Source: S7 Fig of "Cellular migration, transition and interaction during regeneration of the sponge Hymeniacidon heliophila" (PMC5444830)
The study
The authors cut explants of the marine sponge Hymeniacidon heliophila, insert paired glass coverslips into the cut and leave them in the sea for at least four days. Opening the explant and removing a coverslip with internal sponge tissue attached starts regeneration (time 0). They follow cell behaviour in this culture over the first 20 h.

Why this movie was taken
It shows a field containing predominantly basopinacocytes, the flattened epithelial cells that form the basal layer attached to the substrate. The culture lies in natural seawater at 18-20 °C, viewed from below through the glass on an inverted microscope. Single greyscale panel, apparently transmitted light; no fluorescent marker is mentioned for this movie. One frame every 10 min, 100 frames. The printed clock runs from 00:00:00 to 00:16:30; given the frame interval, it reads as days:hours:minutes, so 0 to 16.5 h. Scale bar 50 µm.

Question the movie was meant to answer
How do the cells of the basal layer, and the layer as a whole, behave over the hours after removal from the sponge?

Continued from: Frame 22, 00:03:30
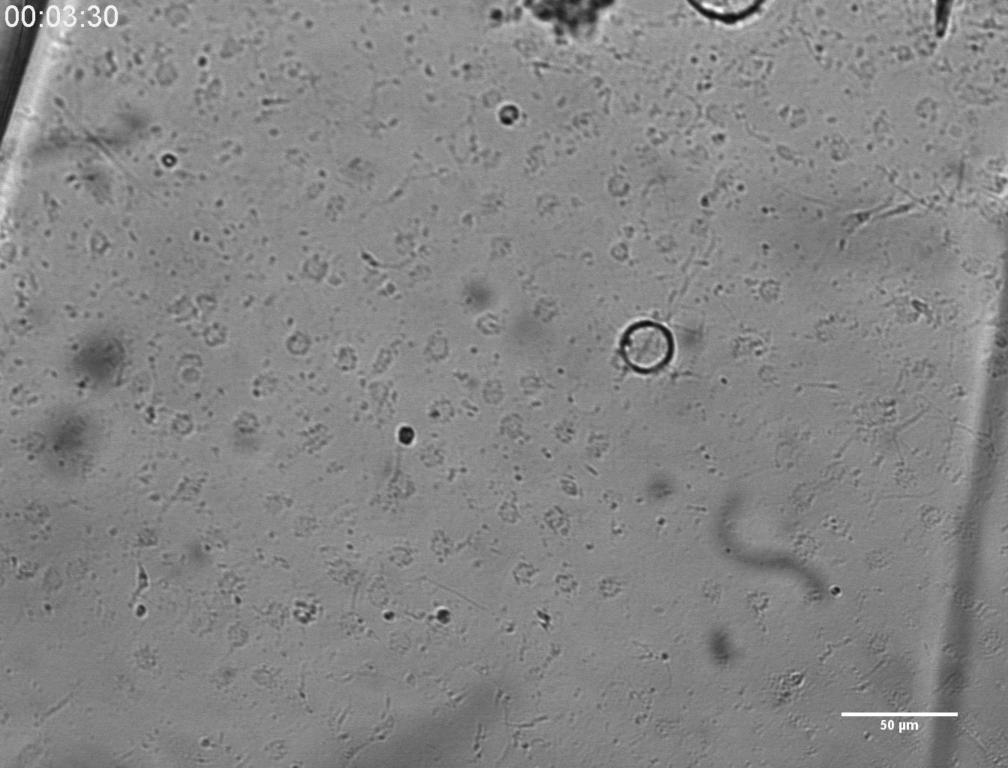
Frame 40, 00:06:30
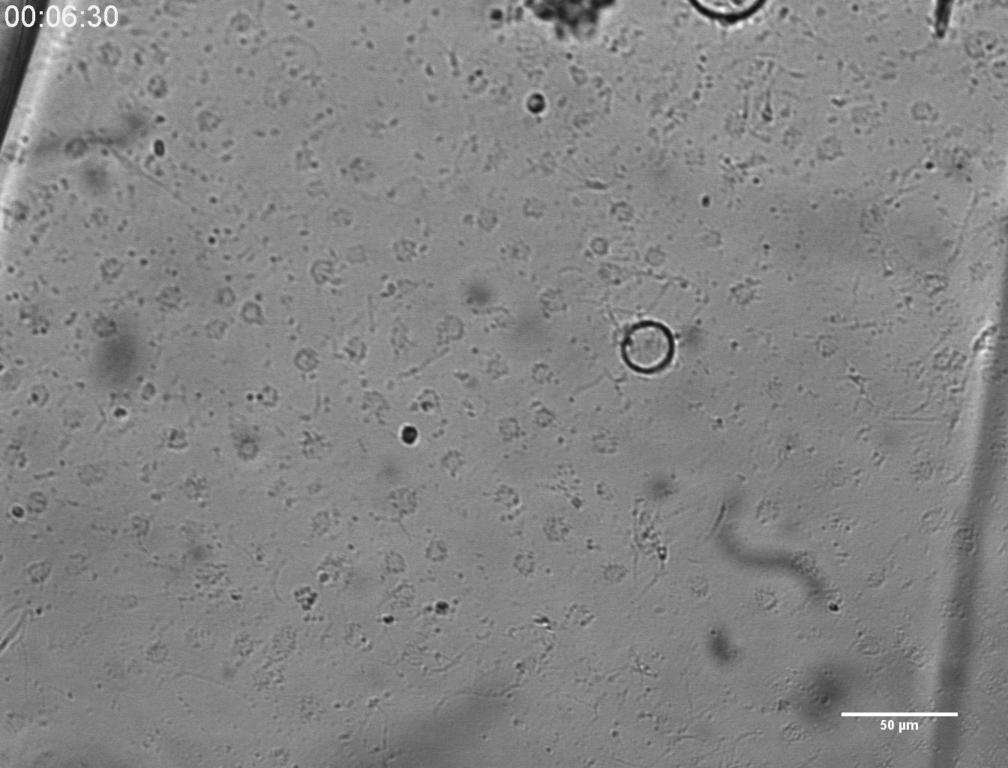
The basal sheet is still attached and shows no gap three hours later, but its cell centres have slowly reshuffled. One basopinacocyte rosette, which lay across the left-hand blurred body, crept about 11 µm to that body's upper edge in the first 40 minutes and then stayed within a few micrometres. The blurred body itself jumped about 10 µm sideways between 5:20 and 5:40 without carrying the rosette along, so it floats above the layer and is no fixed landmark. Other rosettes I can follow typically ended about 5 µm from where they began. I called the centres confined earlier; "slowly remodelling" is better, because loose groups left of the sphere have changed spacing, though I cannot match every rosette across the interval. Cohesive cells probably trade position by remaking contacts and adhesions a little at a time, without the sheet opening.

A small rounded body above the sphere has crept about 13 µm, while the dark bead left of the sphere barely moved. The rounded body may be a cell, or cargo carried by the cells beneath.

Mobile cells turn over far faster: the branched cells near the right-hand spicule have left or changed form, and a granular cell with long processes now lies below the sphere.

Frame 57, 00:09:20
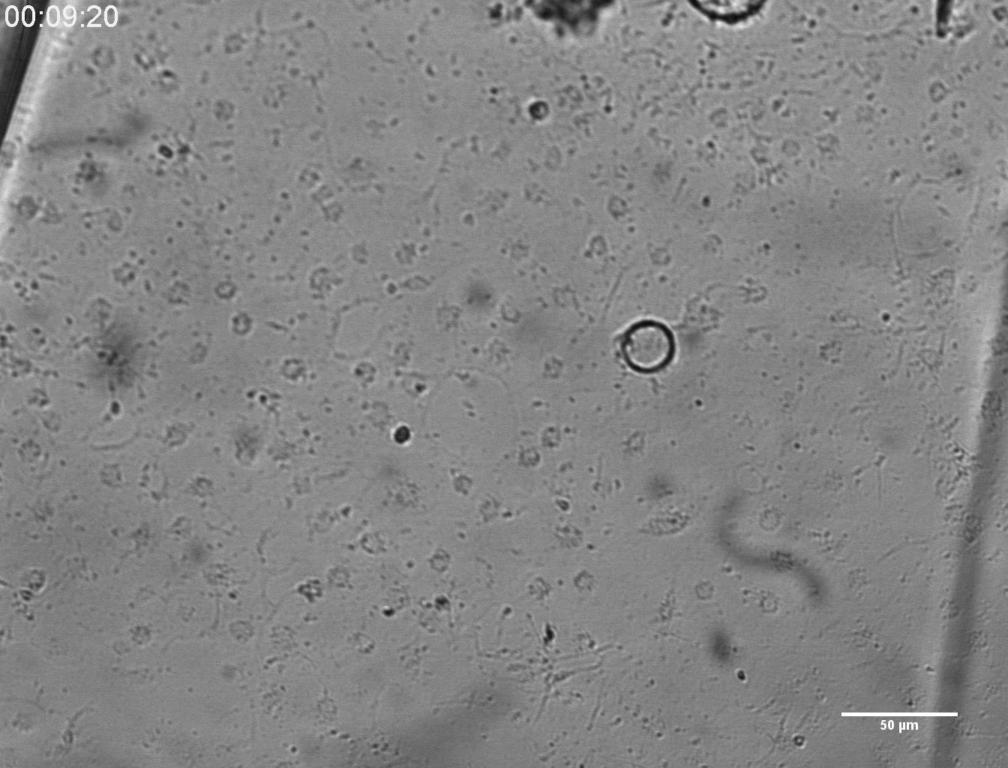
The basal sheet begins to open. Above and left of the bead, a small clear area with a smooth curved edge appears at about 7:40, some 16 µm across, and widens to roughly 30 µm by 9:20. A second, between the bead and the sphere, gains arc-shaped borders from about 8:20 and now spans some 40-45 µm; the fine texture inside it changes far less from frame to frame than before, as expected where the restless layer has thinned or withdrawn.

Basopinacocyte centres beside this second area retreat from it together. Of a close pair at its border, one moves about 15 µm outward and its partner nearly 10 µm, mostly between 7:30 and 8:30; a rosette below the bead goes about 10 µm the same way. Rosettes nearer the right-hand spicule move only a few micrometres and the sphere stays fixed, so this is local. Contacts probably couple neighbours, so a retracting edge carries several cells.

Mobile cells below the sphere form a more lasting arrangement: dark bodies and fine processes build, over the last hour, into a crisscross nearly 60 µm wide. Earlier contacts dissolved faster. This may be early aggregation or simply traffic meeting there. The granular cell nearby now lacks long processes and has settled into a lens about 20 µm long.

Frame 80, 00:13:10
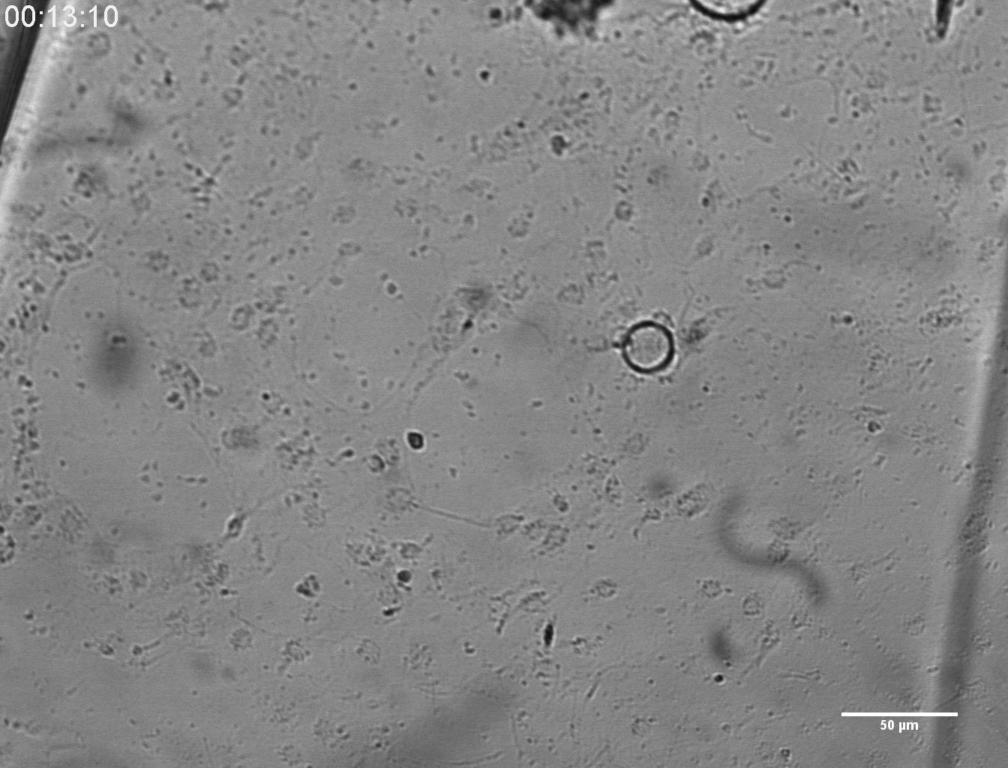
The basal sheet is now becoming a network as its openings widen and basopinacocyte centres gather around them. The area between bead and sphere grows from about 45 to 85 µm, and the one above and left of the bead from 30 to about 50 µm. A third, around the left-hand blurred body, has a smooth lower border by about 10:30, some 45 µm across; it reaches roughly 80 µm by 12:10 and changes little afterward. A smaller one opens above and beyond the sphere, toward the right-hand spicule, from about 30 µm at 10:30 to 60 µm.

The dark bead, which had wandered by about 1 µm per ten minutes, shifts about 4 µm just before 12:00 as the cell edge leaves it and then nearly stops, as if cells had been carrying it and left it on the glass. Straight strands join several clusters, one nearly 35 µm long below the bead. Together with the curved borders, they suggest contractile tension: cells probably release the glass in places while staying joined to neighbours. Very thin cytoplasm could still span the clear areas, so bare glass is unproven. Rosettes in the lower part of the field near the right-hand spicule remain scattered, so the change is uneven.

The crisscross below the sphere has mostly dispersed, which favours passing traffic over lasting aggregation.

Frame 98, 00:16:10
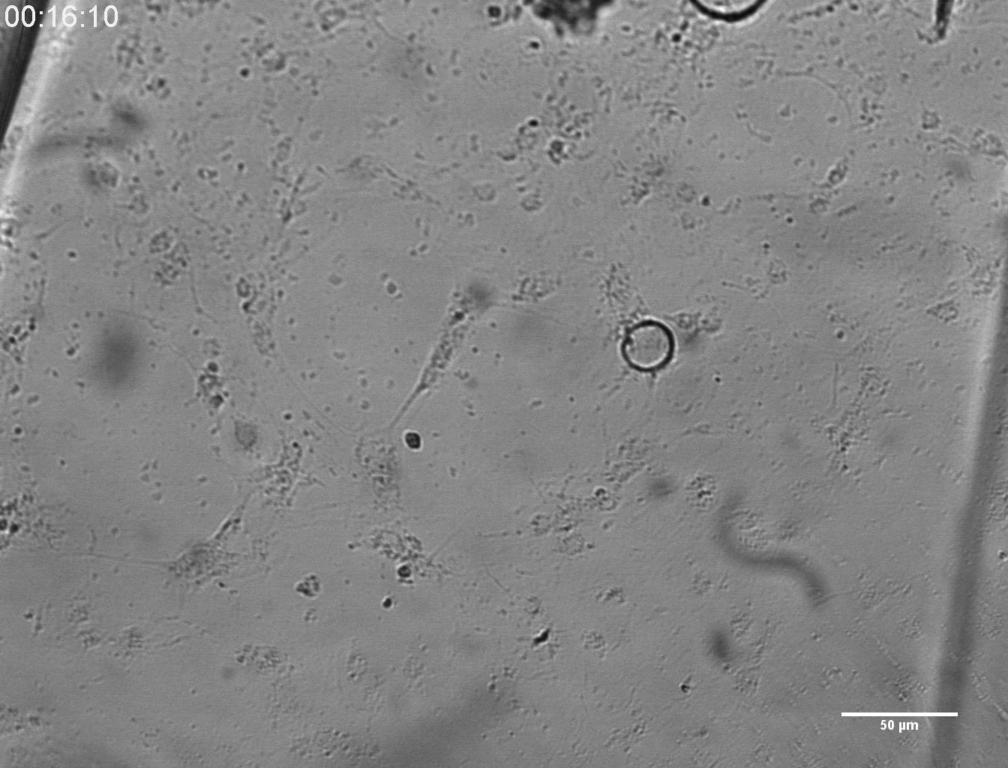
The basal layer left of the sphere has condensed further, from loosely bordered clear areas into compact granular nodes joined by tapered cords. Beside the bead, granules once spread between diverging arcs now lie in one spindle-shaped cord nearly 70 µm long; it was broader at 14:50 and has narrowed since. At the lower edge of the left-hand clear area, a fan-shaped node had already formed by 14:50 and then changed little, though a stalk and fine strands still tie it to neighbours.

Such narrowing between anchored ends probably reflects actomyosin tension along cells that hold their contacts as their broad sheets retract, though crawling into cords could contribute. In the clear areas left of the sphere the fine texture has stopped changing beyond image noise, while it still changes among remaining rosettes; this strengthens the case for cell-free gaps, although a motionless film could remain. Small particles there keep their places, but they did so before the cells left, so they simply lie on the glass. In this sponge, pinacocytes are reported to pass from epithelial to mesenchymal form during collective migration (PMC13582140), so the loosening could be such a step; shape alone cannot show it.

The straight strand below the bead is gone, so links are remade or break. Granular clumps have also gathered against the sphere and below it. Only the lower part of the field near the right-hand spicule keeps scattered rosettes without comparable cords.

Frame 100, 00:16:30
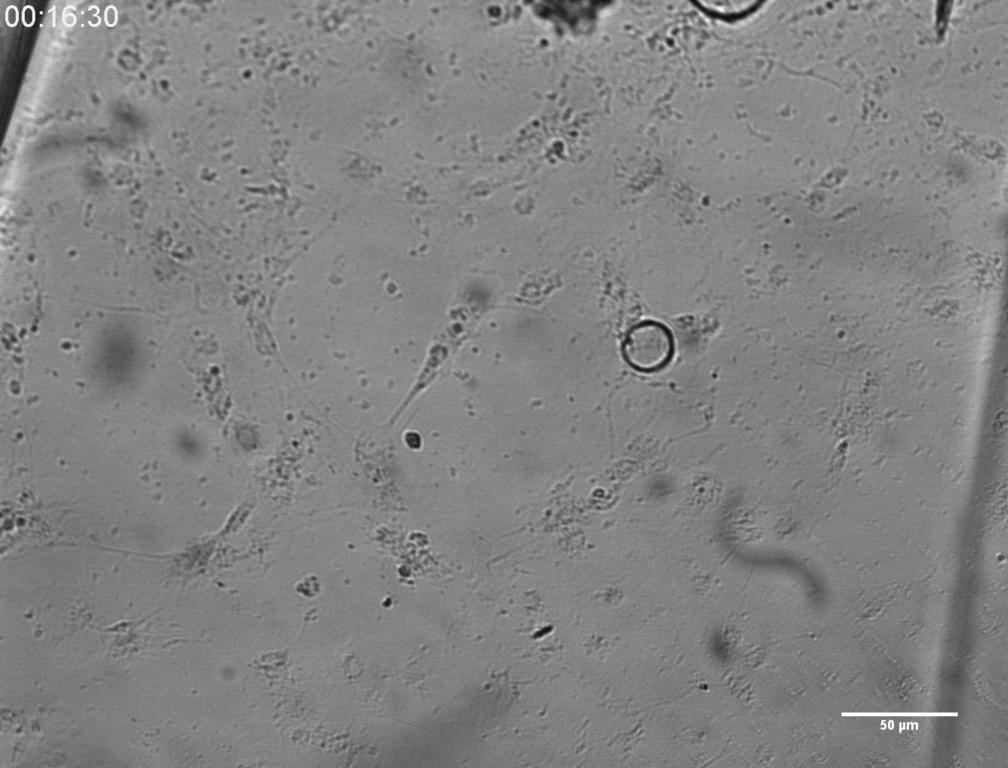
The basal layer is still remaking its links: some cords strengthen while others let go, probably as tension shifts among them. The fan-shaped node's strand to the granular cluster beside the left-hand spicule becomes straighter and more distinct, as expected if cytoplasm or cytoskeleton gathers into a load-bearing link. Its stalk first thickens, with a fine tip still reaching the next node; ten minutes later it ends bluntly and I can no longer see that connection, so it has probably detached or thinned out of view.

Below this node, loose rosettes barely change at first, then one takes on a star shape with fine strands on both sides. Condensation may be spreading there, although a mobile cell lying over it could look similar. The cord beside the bead keeps its length of about 70 µm while its granules separate into clumps, so it is held at its ends but active inside.

Fine processes newly span tens of micrometres below the sphere, probably from mobile cells, which remain active at 16.5 h.

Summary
The basal layer is a sheet of very thin basopinacocytes on glass, recognisable mainly by granule rosettes, probably gathered around nuclei. It stays attached after the tear. During the first two hours, rosettes mostly shift a few micrometres per step, in unlike directions, and by 6:30 they have slowly reshuffled. Mobile cells, probably from the mesohyl, meanwhile crawl across it at up to about 2 µm/min, extending and withdrawing processes without visibly dragging the rosettes.

From about 7:40 the sheet opens. A clear area 16 µm wide appears left of the sphere, others follow by 10:30, and rosettes beside one opening retreat from it together. By 13:10 the openings are roughly 50-85 µm across, and by 16:10 granular material left of the sphere lies in compact nodes and tapered cords, one nearly 70 µm long. Cells probably keep their contacts while retracting from the glass under actomyosin tension. Links are still strengthening and letting go at 16:30. A smaller opening also forms above and beyond the sphere, and clumps gather around it; only the lower part near the right-hand spicule keeps scattered rosettes, so the reorganisation is uneven.

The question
The movie answers this partly. Basopinacocytes are not static: their centres shift individually (1:00, 1:20, 2:20), reshuffle slowly (6:30) and then move away from an opening with their neighbours (9:20). The layer looks continuous at first, then much of it becomes a network of nodes, cords and clear areas (13:10, 16:10, 16:30). Individual motility therefore comes before collective rearrangement.

Cell margins are almost invisible, so I cannot separate gliding cells from shifting nuclei. Texture in the clear areas left of the sphere stops changing beyond image noise, which favours gaps free of active cells, but a motionless film could remain. Tension is inferred from shape. One field also cannot show whether the network is a step in regeneration or a decline of the isolated layer. A sister movie of the same study, titled as a basoepithelial-to-mesenchymal transition, shows similar clearings and granular clumps, and work on this sponge links such a transition of pinacocytes to collective migration (PMC13582140), so a regenerative step is plausible.

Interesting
1. The dark bead left of the sphere wanders by about 0.9 µm per ten minutes until about 12 h, shifts about 4 µm as the cell edge leaves it, then moves only about 0.3 µm per step. Cells probably carried it, then left it stuck to glass. Confidence is moderate: the movement is tracked in two dimensions, but it is a single bead. Test: track many beads with a membrane dye.

2. The layer opens in several separate places, while rosettes in the lower part near the right-hand spicule stay scattered, although the whole field was torn free together. Local adhesion, matrix or cell density may set where the layer gives way. I am confident of the uneven timing, not its cause. Test: stain adhesions and collagen, vary the glass coating, and cut cords or inhibit myosin to see whether they recoil or relax.

3. Mobile cells often withdraw a process and turn, but sometimes travel along it, suggesting probing before commitment. Confidence is moderate, because ten-minute gaps make tracking uncertain. Test: image every 10-20 s with actin labelled, and ask whether mobile cells join the cords.

